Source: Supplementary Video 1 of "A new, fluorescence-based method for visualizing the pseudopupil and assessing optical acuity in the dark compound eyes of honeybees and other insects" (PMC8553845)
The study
The authors apply a fluorescent dye (Lucifer Yellow or Neurobiotin 488) through a cut in the back of the head of living insects, and test whether the stained eye can be used to find which ommatidia (the eye's optical units) look towards the viewer. In some pale eyes these ommatidia appear as a dark spot, the dark pseudopupil; in dark-pigmented eyes, such as the honeybee's, it cannot be seen.

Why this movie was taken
To show stained eyes from changing angles. Three parts play one after another, with title cards. Part 1: dragonfly Aeshna cyanea, Lucifer Yellow, fluorescence stereomicroscope, motorised rotation at 3°/s; its card says fluorescent and dark pseudopupil views are shown. Scale bar 500 µm. Part 2: female hoverfly Eristalis tenax, Neurobiotin 488 left in the head for more than 3 h; a computer-rotated 3D rendering of a confocal stack, not live rotation. Part 3: honeybee forager Apis mellifera, Lucifer Yellow, stereomicroscope, motorised mount; its speed and scale bar length are not given in the text available. Brightness reports dye fluorescence in fluorescence views. No clock is known.

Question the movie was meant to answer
How does the stained eye look from different directions, where is signal seen, and does this differ between the parts?

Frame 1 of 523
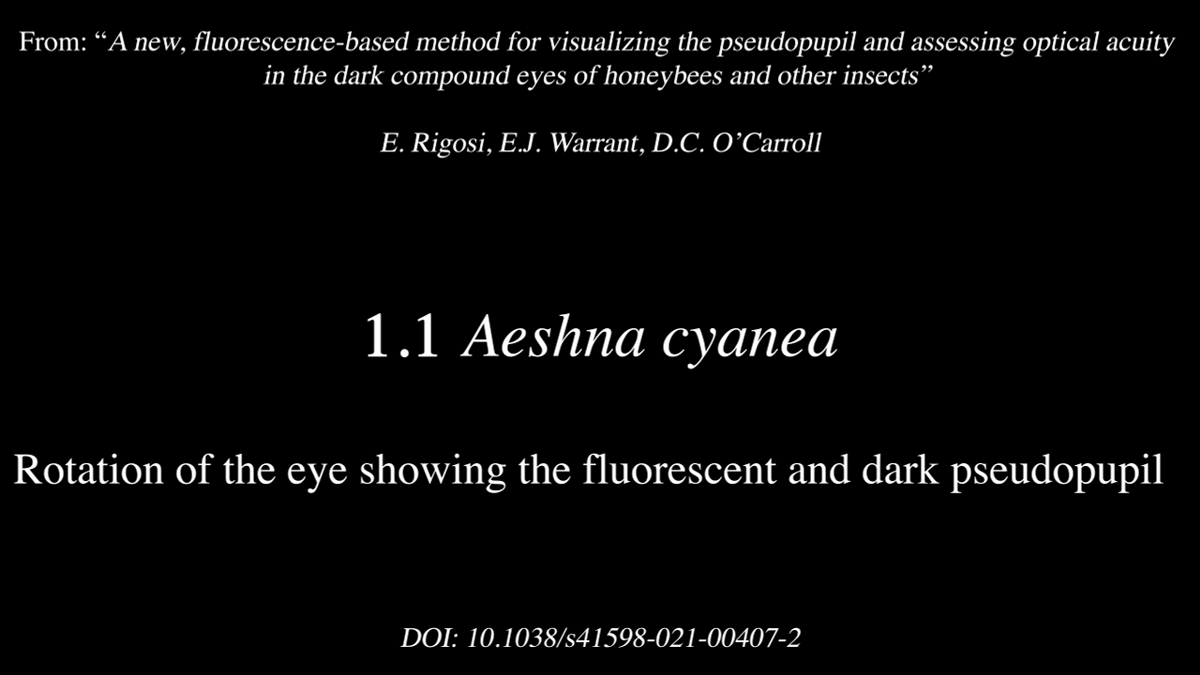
The system is the compound eye of a living dragonfly, *Aeshna cyanea*, an array of thousands of ommatidia that each sample a slightly different direction. In a typical ommatidium, the corneal lens and crystalline cone focus light onto the rhabdom, the light-guiding stack of rhodopsin-bearing microvilli built by the photoreceptors, while pigment cells block stray light from neighbours. In pale eyes, the ommatidia aimed at the viewer absorb the light that others scatter back, which makes the dark pseudopupil. It is an optical effect, so it should slide across the facets as the eye turns.

The experiment reverses the direction of light. Lucifer Yellow enters through the cut head and, if it reaches the photoreceptors, the same optics should send its emission out along each ommatidium's viewing axis. Only facets aimed at the viewer should then glow, even where dark pigment hides the ordinary pseudopupil, as in the honeybee. Dye lying in the cornea or in haemolymph spaces would instead probably give a diffuse signal, or one fixed to the tissue.

No eye is visible yet: the card announces a rotation showing a "fluorescent and dark pseudopupil", so staining and the state of the photoreceptors cannot be judged. The useful test will be whether the two spots occupy corresponding facets and move alike.

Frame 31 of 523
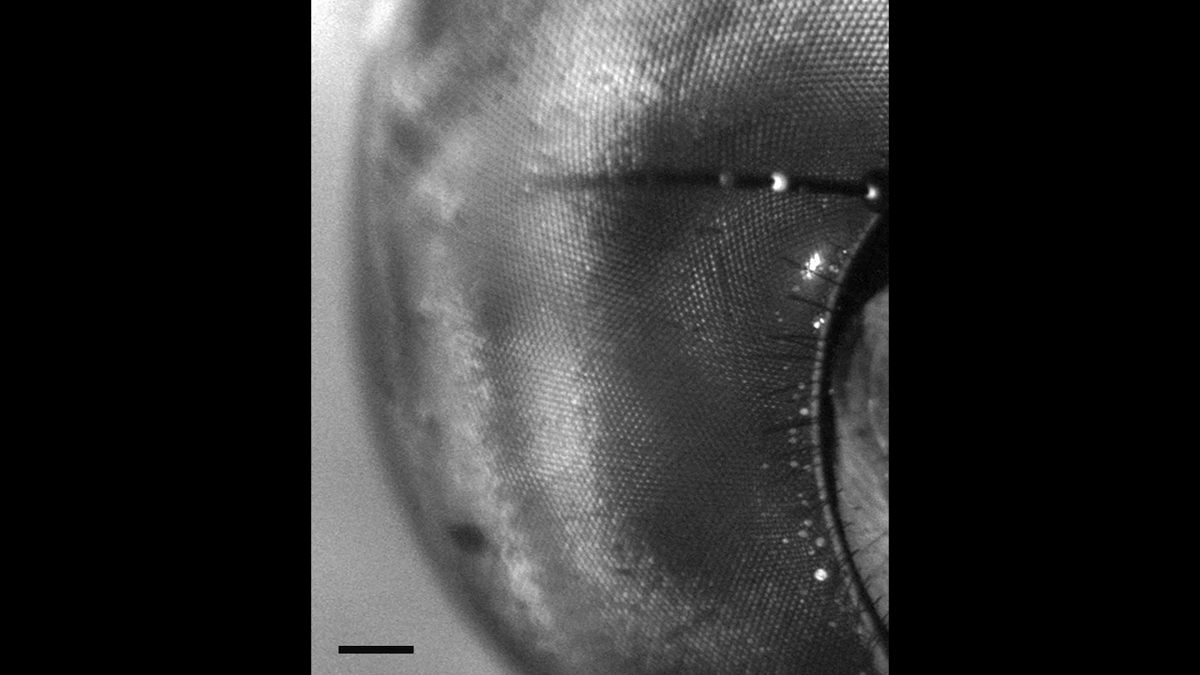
The dragonfly's eye comes into view, its ommatidia packed in a near-hexagonal lattice beside the bristly face, with the thin antenna crossing in front. The brightest part of the eye is a compact cluster of roughly ten facets just below the antenna, about 0.2 mm from the face margin and crossed by a dark marginal bristle. This is where ommatidia probably aim at the viewer, so the cluster is a candidate fluorescent pseudopupil: Lucifer Yellow emission sent out along their axes. It could also be a corneal glint, or dye beside the bristles, since smaller bright spots sit near other bristles on the same margin.

The facets look coarser above the antenna. Living aeshnids have specialised dorsal ommatidia, and their enlarged dorsal eyes help them see prey against the sky [PMC6092361], so this is probably the same regional specialisation.

Broad dark areas lie beside the face, and a small dark spot sits near the outer rim. The broad areas could include the dark pseudopupil, where rhabdoms absorb light along the viewer's axis; the rim spot is more likely local pigment or a blemish. One view cannot separate these: a pseudopupil should slip across facets during rotation, whereas pigment should stay with them.

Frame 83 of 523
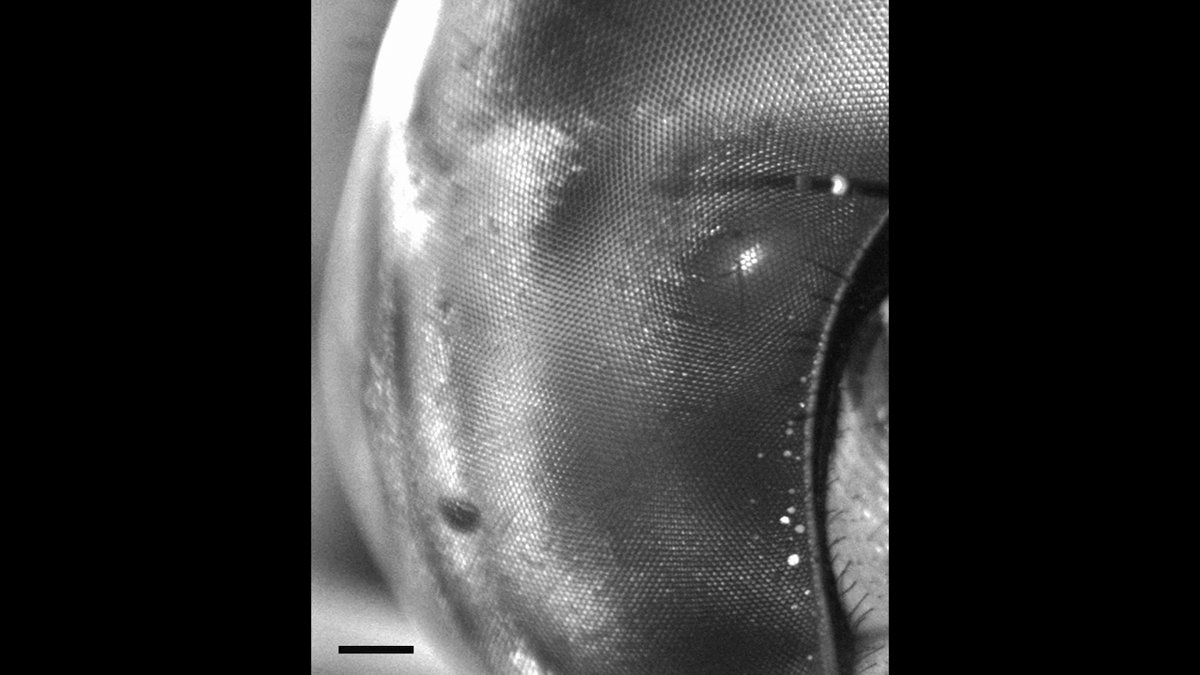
The set of dragonfly ommatidia sending light to the viewer changes as the head turns. The bright cluster now lies about 0.7 mm from the face margin instead of 0.2 mm, while the margin barely moves. A dark streak fixed on the cornea shows that this is slip and not just the eye opening to view: the cluster began about 0.6 mm to the face side of the streak and now almost touches it, having crossed roughly ten facet columns. The light has passed from lens to lens, as expected if Lucifer Yellow in photoreceptors is guided out along each optical axis. The lit facets are nearly filled with light, which also favours guided emission, although a corneal glint would slip too. The cluster brightened after clearing the marginal bristle and has just begun to dim.

The small dark rim spot keeps its place in the same mottled tissue, supporting a fixed mark. The rimward edges of the broad dark areas have instead advanced about 0.3 mm closer to it, so they are not simply fixed pigment and could be accessory pseudopupils or shading that depends on angle. Facets above the antenna are about a third wider than those below (about 57 against 43 µm), strengthening the case for dorsal specialisation.

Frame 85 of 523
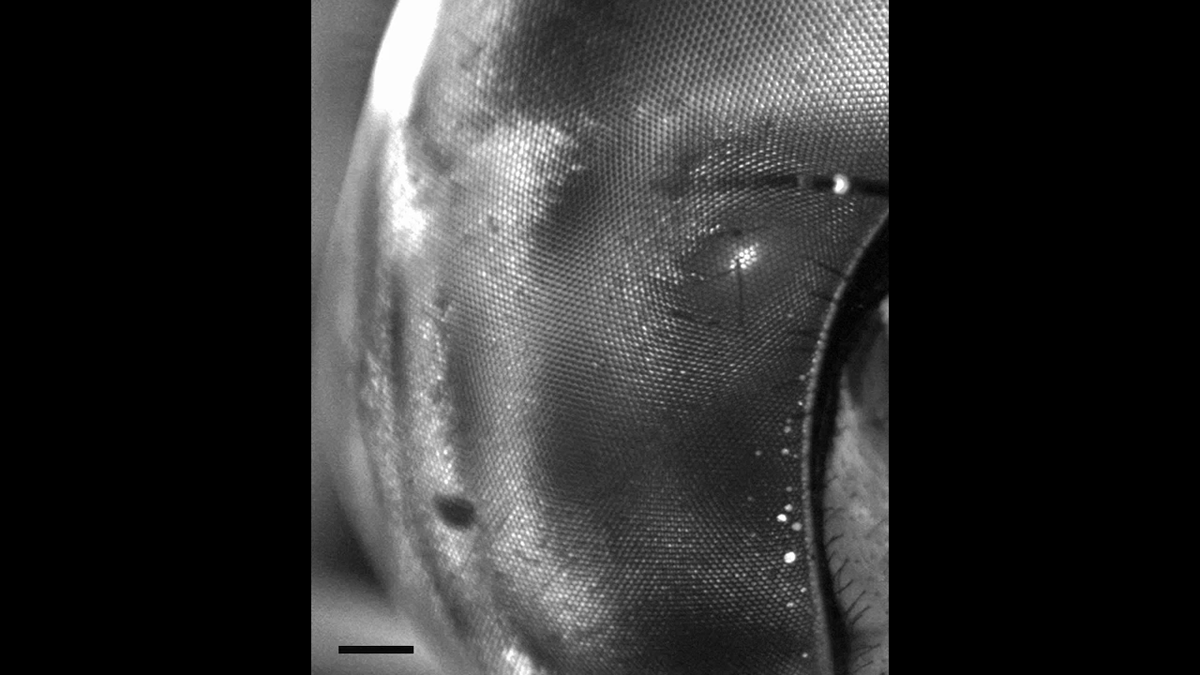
The dragonfly's eye shows no clear biological change over this very short step. The bright cluster stays in almost the same facets, at the same distance from the face margin, with the dark corneal streak still at its rimward edge.

The whole view dims by about a sixth and the rim tissue jogs slightly, as it has in other neighbouring frames. The broad darkness beside the face looks wider mainly for these reasons: relative to the rim mark, its edge moves by less than one facet. This is too little to count as a new group of ommatidia going dark, and so brief a dimming cannot be read as dye loss or movement of screening pigment.

The broad patch is not centred on the bright facet cluster, as the main dark pseudopupil should be if both mark the same viewing axis. It may be an accessory pseudopupil, formed where light leaks into neighbouring ommatidia, or angle-dependent shading. The step is too small to separate guided Lucifer Yellow emission from a corneal glint.

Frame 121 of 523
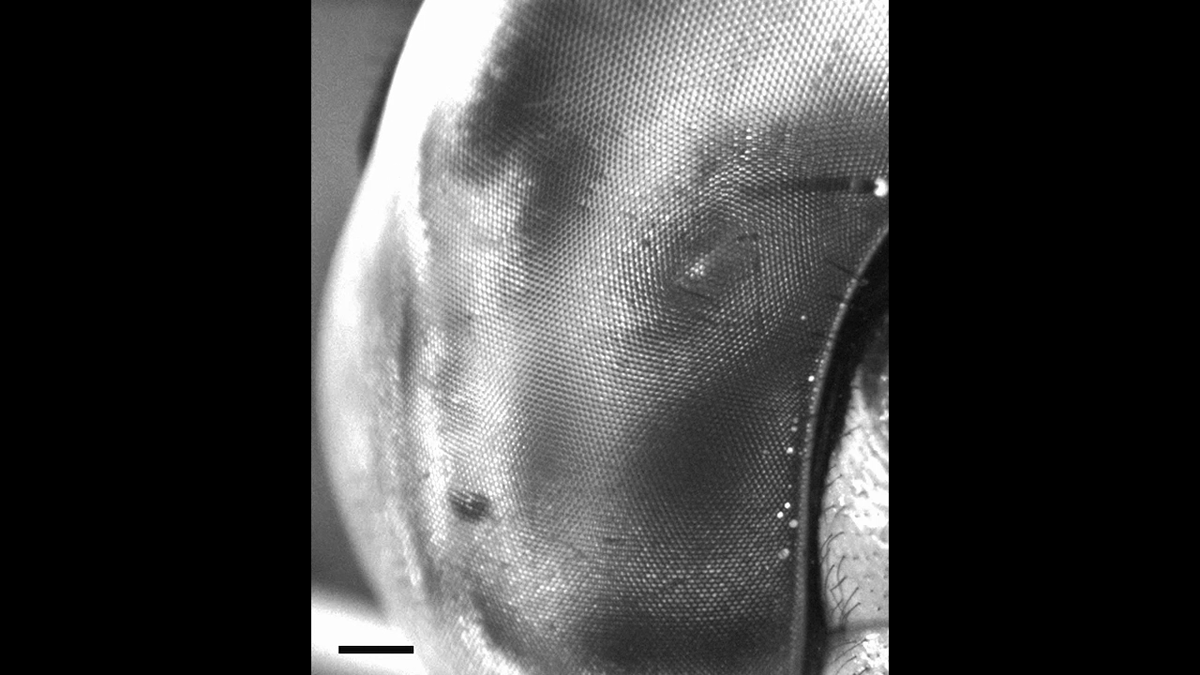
The dragonfly's eye is bringing its more rimward ommatidia to face the viewer. As the antenna and rim mark shift one way with the tissue, the bright cluster slips the other way, widening its gap from the face margin from about 0.7 to 1.1 mm. It passes right across the dark corneal streak and now lies nearly half a millimetre, about ten facets, beyond it. A small dim zone ringed by brighter facets travels with it. This zone is a better candidate for the main dark pseudopupil than the broad patch, since rhabdoms aimed at the viewer should absorb light there.

The cluster itself fades by about a third while much of the eye brightens. Uneven dye loading, bleaching or screening pigment closing around the rhabdoms could weaken Lucifer Yellow emission this way. A corneal reflection whose angle to the lamp is changing could fade too, but it should probably make a small point on each lens, whereas the lit facets stayed nearly filled for most of the passage. Guided emission is therefore favoured but not proven.

The broad dark patches behave differently: the lower one lightens on its rimward side, while the upper one spreads toward the rim. They probably combine secondary pseudopupils with regional pigment and shading. The rim mark stays with its mottled tissue, though some facets over it now shine.

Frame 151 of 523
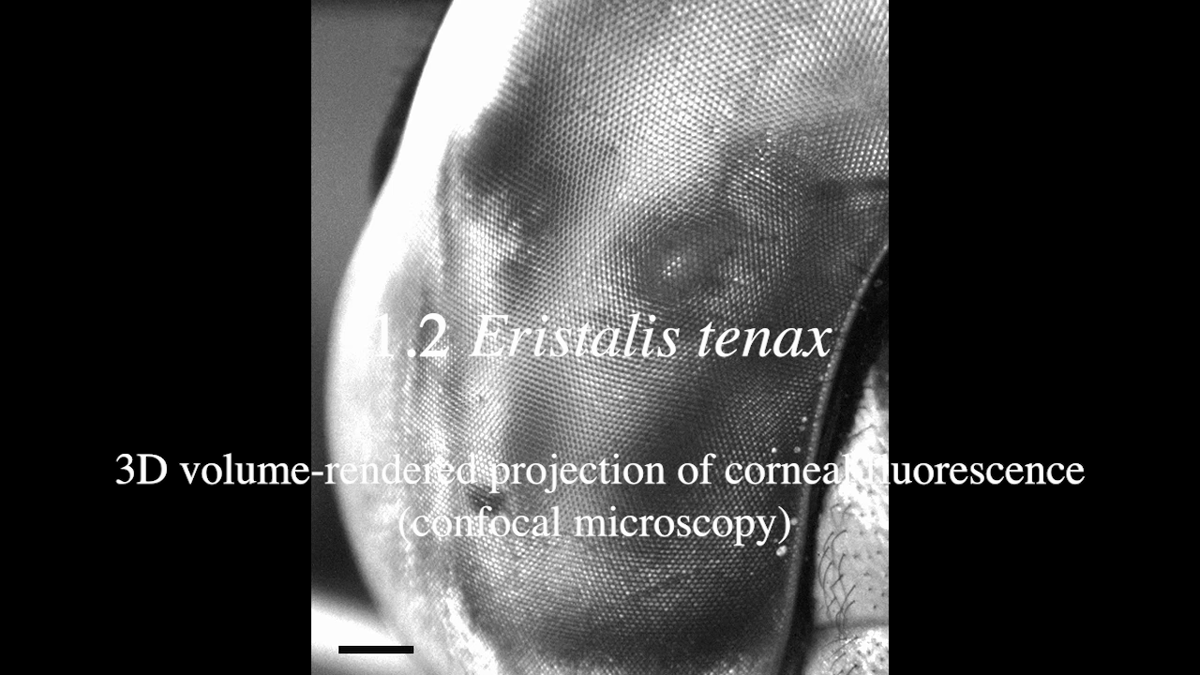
The dragonfly eye keeps passing the role of facing the viewer to ommatidia farther from the face. The rim mark moves about 0.1 mm one way with its tissue while the bright cluster slips about 0.15 mm the other way, a steady relay that crosses about six more facets relative to the dark corneal streak. The gap from the face margin is now about 1.4 mm. The cluster has dimmed only slightly more and is down to a handful of lit facets. A band of brighter facets now closes around the dim zone on the face side as well. The cluster lies inside this zone but off-centre, toward the rim, so the two travel together without sharing exactly one centre. Absorbing rhabdoms around guided Lucifer Yellow emission could produce this, with uneven dye loading shifting the bright core; a corneal glint inside a dark pseudopupil is not excluded.

The inner lobe of the upper dark patch lightens while its rimward lobe persists, so angle-dependent shading probably overlies regional pigment.

The hoverfly card fading in promises "corneal fluorescence", which could mean emission leaving through the lenses or dye in the cornea. Because that rotation is computed from one stack, slip between facets cannot be the test there.

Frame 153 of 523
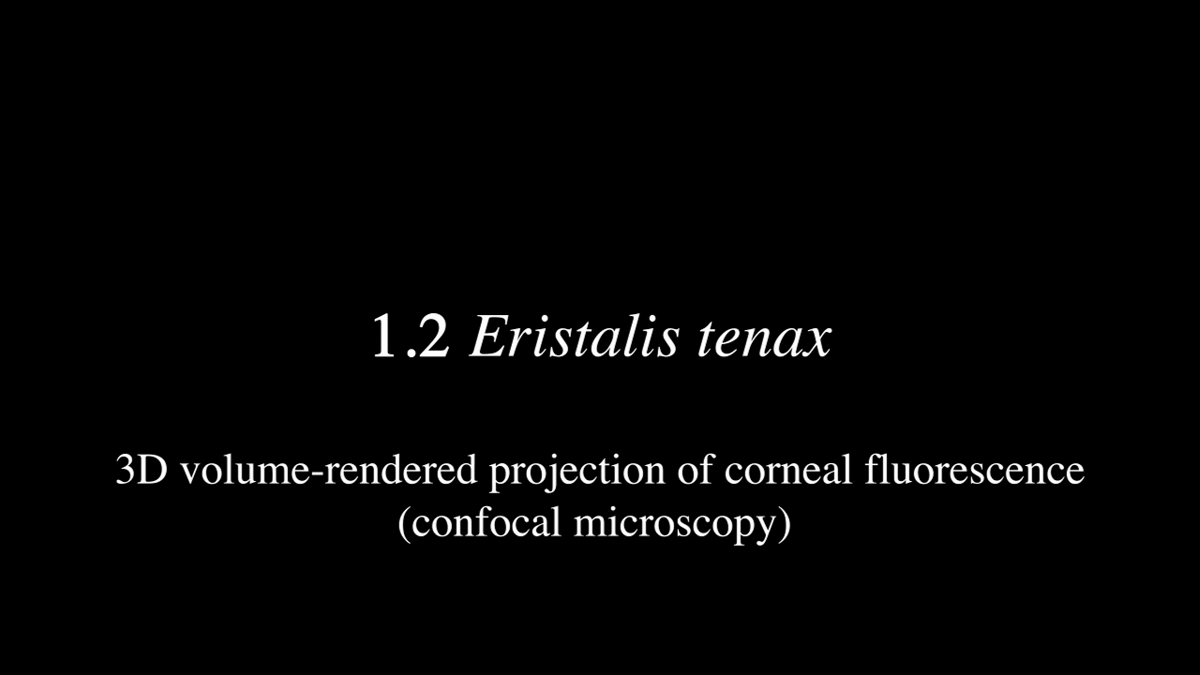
The hoverfly shows no tissue yet, as only the *Eristalis* card is present, and the dragonfly sequence has ended with its bright core and dim surround still sharing an axis. Whether that core was Lucifer Yellow emission or a corneal glint stays unresolved.

The next eye is built differently. In flies, the light-guiding rhabdomeres of each ommatidium stay separate, so receptors under one lens look in slightly different directions, and receptors under neighbouring lenses share a direction. If Neurobiotin has filled the photoreceptors, emission guided out toward the objective should therefore leave through a small group of neighbouring facets, perhaps unequally bright. Dye bound in the cornea or lying around the cones would more likely mark facets broadly.

The confocal stack fixes whichever facets were emitting toward the objective when it was recorded. A bright group that turns with its lenses would thus not count against a pseudopupil; how tightly the signal is confined will be the informative feature.

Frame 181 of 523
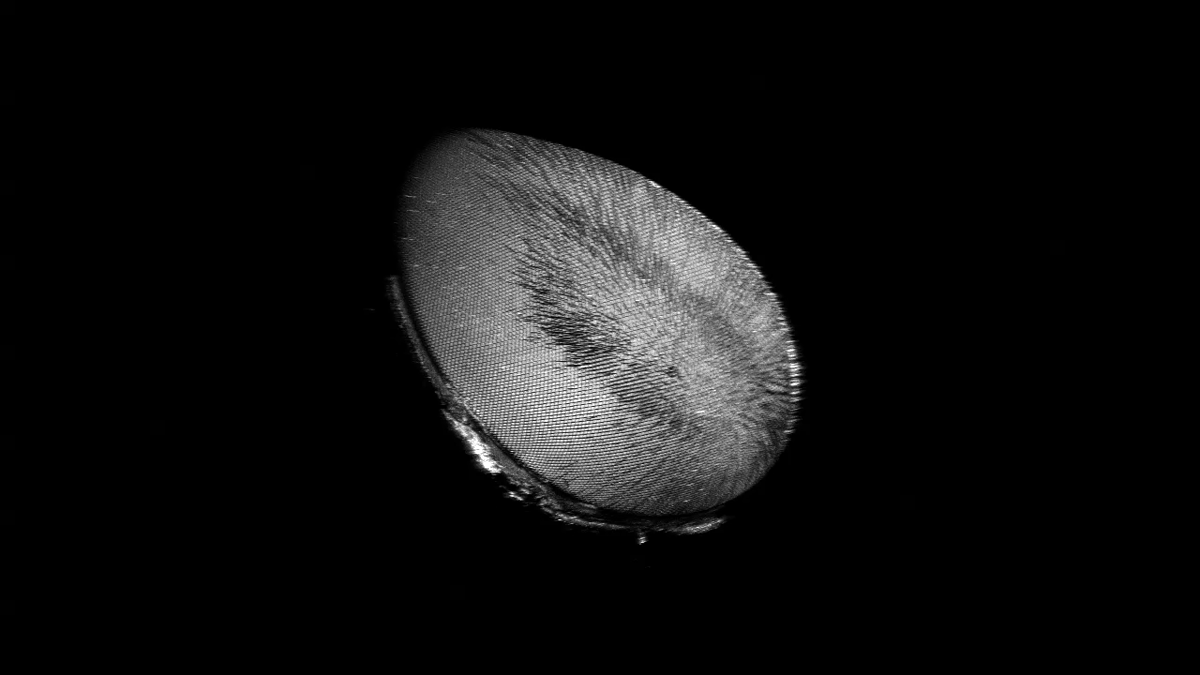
The hoverfly's cornea fluoresces across almost the whole eye, so this signal outlines the lens array rather than picking out the ommatidia that faced the objective. Thousands of facets are resolved in regular rows, and no small group outshines its neighbours as guided Neurobiotin emission should. Probably the lens cuticle itself glows, by autofluorescence or bound dye; without an unstained eye these cannot be separated. The photoreceptors' loading therefore remains untested here, since a weak pseudopupil could be hidden under the corneal signal or excluded from the rendering.

Dark, fine streaks gather into two irregular bands running along the eye. *E. tenax* is known for two stripes of dark hairs on its eyes, and these probably absorb or block light over the facets beneath. The bands should thus not be read as dark pseudopupils, which would be compact and centred on a viewing axis. The bright strip beyond the eye margin is probably head cuticle, supporting a cuticular contribution.

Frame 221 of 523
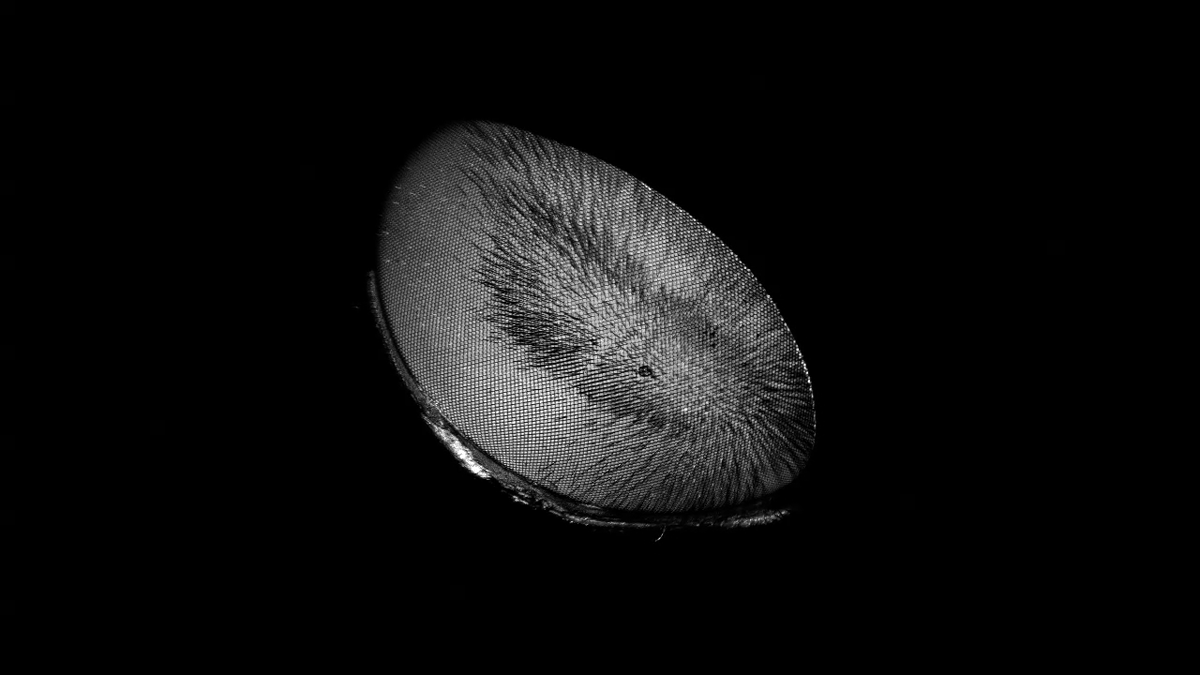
The hoverfly's corneal lenses keep fluorescing across the whole eye as the rendering turns, and the pattern stays with the tissue: the hair bands, a small dark ringed spot beside the lower band and the bright head-cuticle strip all move together. Because the stack was recorded from one direction, this shared motion only shows that they are fixed in the volume. More informative is that still no compact facet group outshines the rest, so signal from the lens cuticle continues to dominate.

The hairs' pattern is now clearer. Fine dark streaks are short in the central eye and longer toward its margin, fanning outward, and many lie outside the two bands I emphasised before. Hairs standing roughly along each facet's normal would probably block light this way, casting longer shadows where the eye curves away from the objective. The bands then probably mark denser or darker hairs. The ringed spot, confined to a few facets, is probably a local lens defect or debris.

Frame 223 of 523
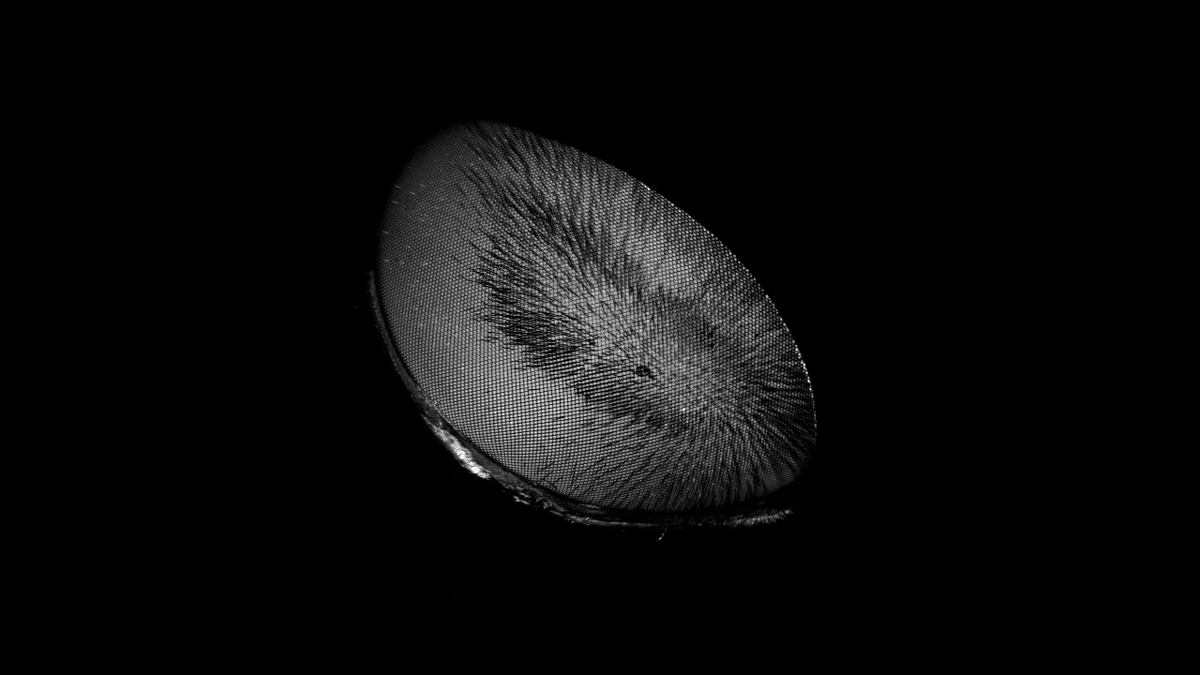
The hoverfly's eye shows no biological change over this short step. The lens array, hair streaks and ringed spot keep their arrangement and shift only minutely together. Facets, hairy regions and head cuticle all dim together by nearly a fifth, abruptly, between one frame and the next; because this is a rendering of an already recorded stack, that cannot be dye loss, bleaching or a photoreceptor response. A jump this sudden is probably a change in how the volume is drawn at this angle.

The steady pattern does refine the hair reading. Lenses along one side and at one end of the eye are almost free of streaks, even where the surface curves away, so my earlier description of streaks lengthening toward the margin applies only to the hairy part. Curvature may lengthen the shadows, but regional hair distribution probably decides where they occur. The clear facets also fluoresce evenly, with no compact bright group, so missing hair shadows do not reveal a pseudopupil there.

